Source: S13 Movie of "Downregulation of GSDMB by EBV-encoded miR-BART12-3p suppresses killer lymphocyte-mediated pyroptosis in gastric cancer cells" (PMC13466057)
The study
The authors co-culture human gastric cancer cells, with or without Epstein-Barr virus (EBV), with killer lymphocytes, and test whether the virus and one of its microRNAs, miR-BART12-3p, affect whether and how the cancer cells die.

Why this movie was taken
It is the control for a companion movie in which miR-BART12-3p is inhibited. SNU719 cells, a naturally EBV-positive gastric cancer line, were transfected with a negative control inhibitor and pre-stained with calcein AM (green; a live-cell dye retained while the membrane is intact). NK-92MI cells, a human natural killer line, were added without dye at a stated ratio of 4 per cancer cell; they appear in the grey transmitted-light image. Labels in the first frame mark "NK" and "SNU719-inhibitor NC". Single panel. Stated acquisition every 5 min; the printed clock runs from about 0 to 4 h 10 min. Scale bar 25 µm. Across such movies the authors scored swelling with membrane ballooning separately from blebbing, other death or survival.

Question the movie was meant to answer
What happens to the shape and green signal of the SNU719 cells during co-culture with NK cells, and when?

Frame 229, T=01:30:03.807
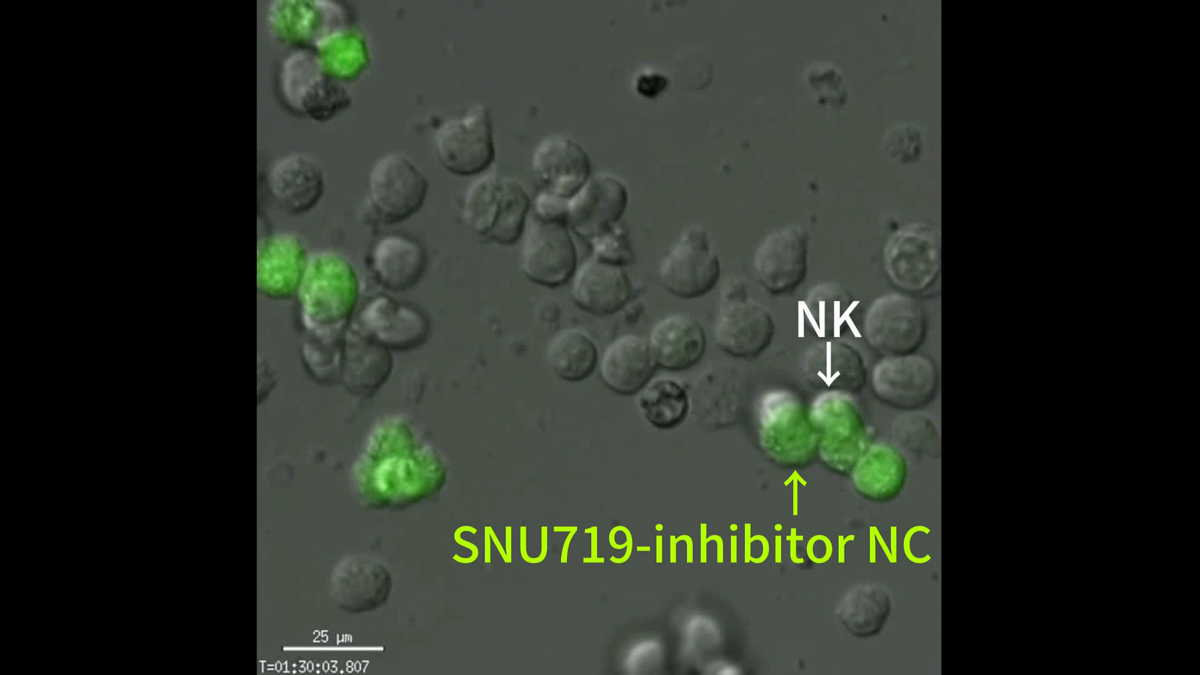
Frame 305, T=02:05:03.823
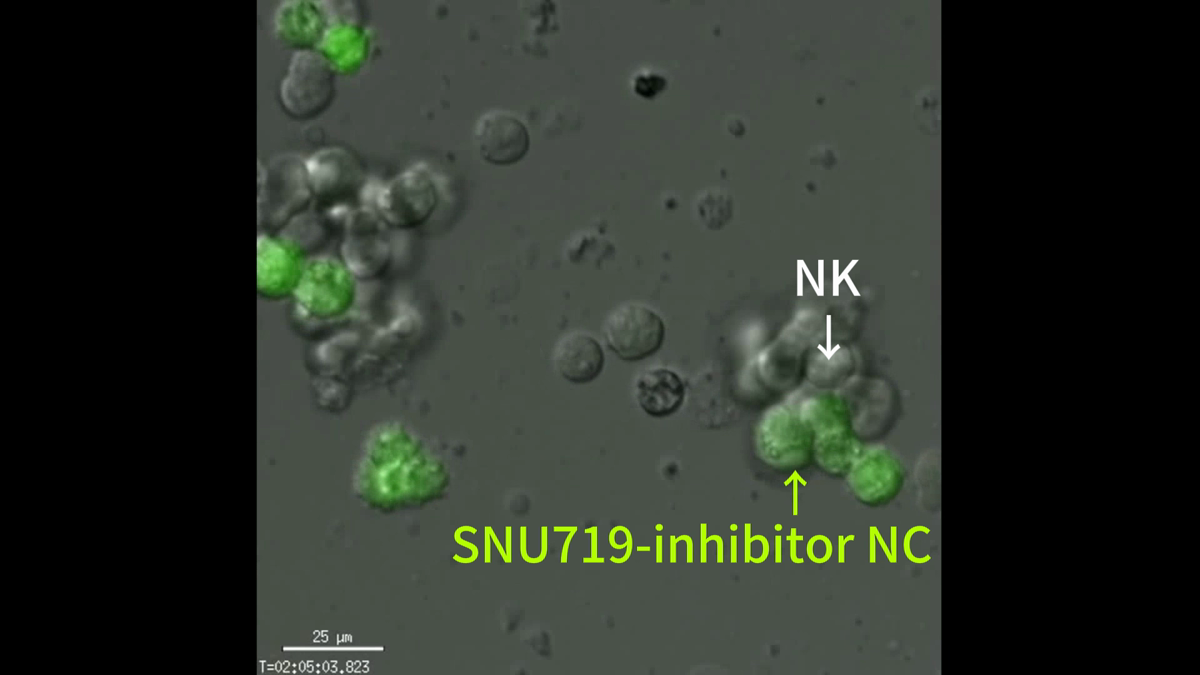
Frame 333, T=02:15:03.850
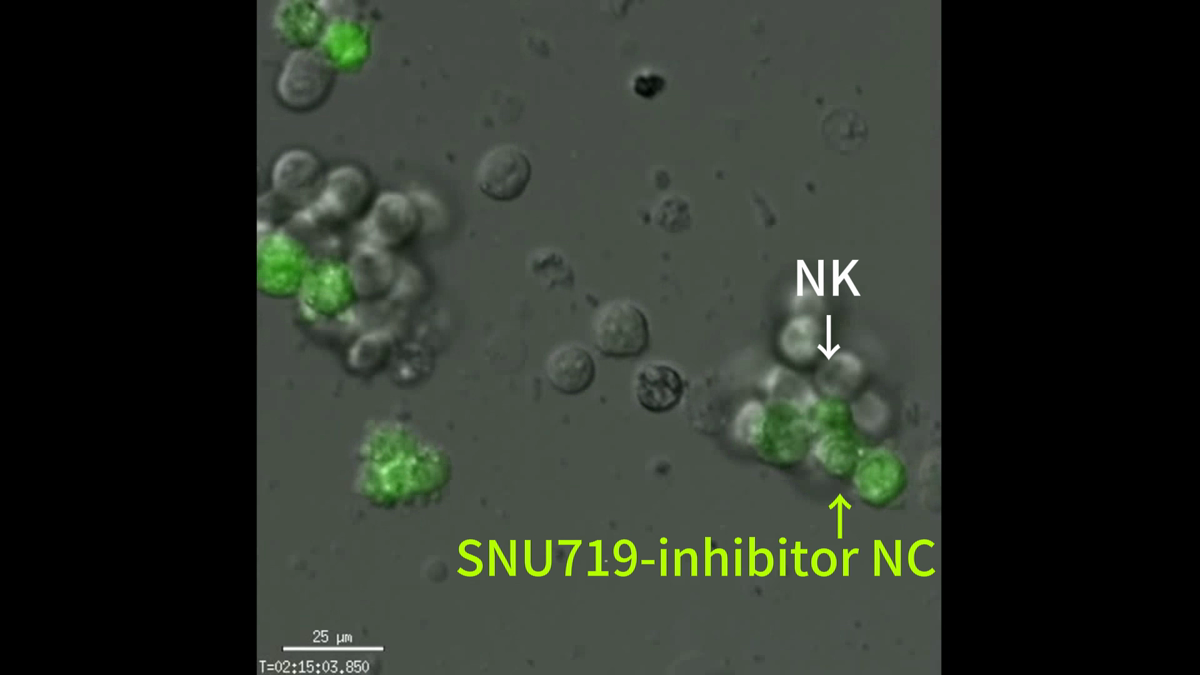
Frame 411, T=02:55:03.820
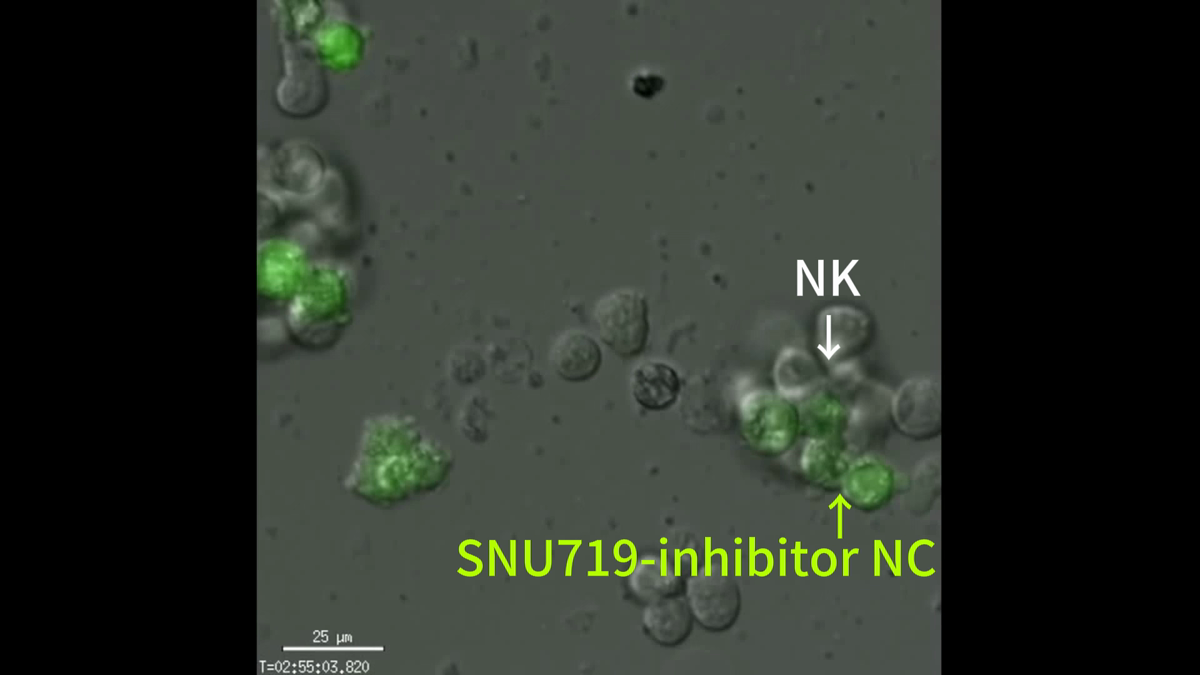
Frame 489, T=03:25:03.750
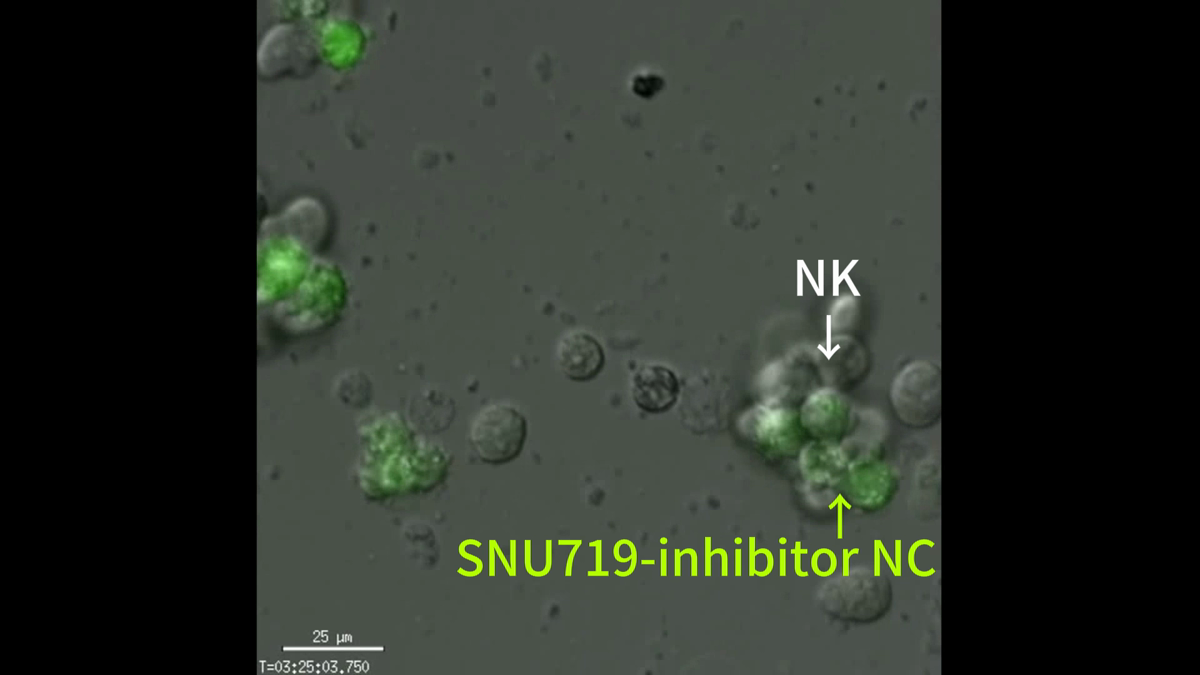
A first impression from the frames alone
Cancer cells bleb and fragment their outline for about three hours without an attached NK cell. Seen: the cluster becomes finely ragged from about 1:10-1:15, then knobbly, lobed, and finally a mass of small rounded protrusions at 4:05-4:10, keeping some calcein throughout. The only clear contact is a brief touch near 1:10, and no attacker stays. Known: apoptosis, contractile blebbing, loss of attachment and light stress can all make such surfaces, and a brief cytotoxic hit can act after the NK cell leaves. Inference: either one short touch started a slow, dye-retaining injury, or the blebbing is target-intrinsic. The second would mean part of the blebbing scored in co-culture is not NK killing. The most heavily attacked cells are not the most blebbed ones.

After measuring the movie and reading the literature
Cancer cells bleb without an attached killer cell
One small clump of dye-loaded gastric cancer cells turned slowly ragged and knobbly over about three hours with no killer cell staying attached; one untouched pair in the companion movie also blebbed and burst, but one untouched clump in another movie did not, so the cause is open.

The tests that would decide the cause are missing: no film of SNU719 without NK cells is listed, and there is no caspase or death dye, z-stack or light control. What follows is therefore an observation with a weak preference about its cause.

SNU719 cells in this control film should show what EBV-positive cancer cells do when NK cells arrive. The lower-left clump stands apart from the NK crowds. Enlarged views show it smooth for an hour, finely ragged at about 70-85 min and a mass of small knobs by 4 h. Outline roughness confirms the late change (1.06-1.17 px early, 1.3-1.7 px at 220-250 min) but not the early one: it dips between 80 and 150 min. A second texture measure did not register the change at all. No NK cell stays attached from 90 min on, but earlier there were several near passes and a clear touch on the top cell at 70 min. The slow fading of green is shared by other cells and says little.

Did the touch cause it? This clump cannot decide, because it was touched. Two objects had no NK contact seen in film, and they disagree. In S14 a doublet grows spikes within 5-10 min, balloons after about 2:15 and loses its dye by about 3:00. All six objects measured in that field, two of them with NK cells attached, lose most dye between about 2:20 and 3:15. In S7 an isolated clump stays compact for 2 h 15 min while NK-crowded clumps fragment. Only four of the six S14 objects roughen early by the measure, and contact before filming cannot be excluded. Some S8 cells are already spiky at the first frame. I put target-side injury at about 50%, a brief hit at about 33% and a soluble factor at about 14%. Whether preparation or light would be responsible is untested.

The paper shows this clump in Fig 6J with a blue arrow, the sign used elsewhere for apoptotic blebbing or non-pyroptotic death. The blebbing is thus in the paper. I found no treatment of contact history, but read passages, not the whole text. Blebbing and survival are pooled as non-pyroptotic, so S13's clump does not inflate the pyroptosis score; contact-free ballooning as in S14 could. The blots with -NK lanes and the LDH assays are separate from these films and are not challenged by one doublet.

Verdict: the blebbing is real in one cluster; its independence from NK cells is not shown. The claim that the most attacked cells bleb least is not supported: the right-hand, NK-adjacent cell roughens at least as much.

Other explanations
(a) Brief NK hit with delayed slow apoptosis, about 33%. For: touch at 70 min coincides with visible raggedness, near passes at 45-85 min; measured roughening only from about 170 min leaves ample lag; S7's untouched cluster stays compact while NK-crowded clusters fragment. Against: one touched cell but a whole-cluster change by eye; does not explain the S14 doublet unless it was hit before filming. (b) Soluble factor or granule contents from the culture, about 14%. For: near-synchronous dye loss in S14. Against: S7 isolated cluster under a dense NK population. (c) NK cell hidden above or below, about 2%: no out-of-focus body is seen, though such bodies are visible on the other clusters; no z-stack to exclude it. (d) Imaging artefact, about 1%: lobes visible in transmitted light.

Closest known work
Only PMC13466057 (the source) was opened: it marks the same cluster as blebbing / non-pyroptotic; what is left as new is only the contact history (no attached NK cell) and the untouched ballooning doublet in S14. Not opened, abstract openings only: PMC8410835 (sublethal CTL hits add up to kill solid-tumour cells; T cells, several hits); PMC7386628 (delayed killing after multiple CTL hits, simulation); PMC1828617 (NK serial contacts, mostly lysis); PMC2939899 (photosensitiser-loaded tumour cells die within minutes of light; designed photosensitiser, not calcein); PMC12735423 (EBV silences GSDME in gastric cancer); PMC5562680 (NK-92MI killing of MCF7 in time-lapse; my read failed on the call limit). Six searches surfaced no paper on contact-free blebbing of calcein-loaded SNU719; this is a weak negative.

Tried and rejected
Rim-texture measure: flat although lobes are visible, so it fails its own positive control and is not used as a negative. Outline roughness does not support the 70-80 min onset. Area shrinks from 5929 to about 5300 px: no swelling. Calcein loss as a sign of leak: rejected, smooth fading in every cell from frame 1. 'Most attacked are not most blebbed': not supported; the NK-engaged lower cell of the left pair becomes ragged by 155-180 min, the right cell roughens at least as much as the cluster, and in S7 the NK-crowded clusters fragment most.

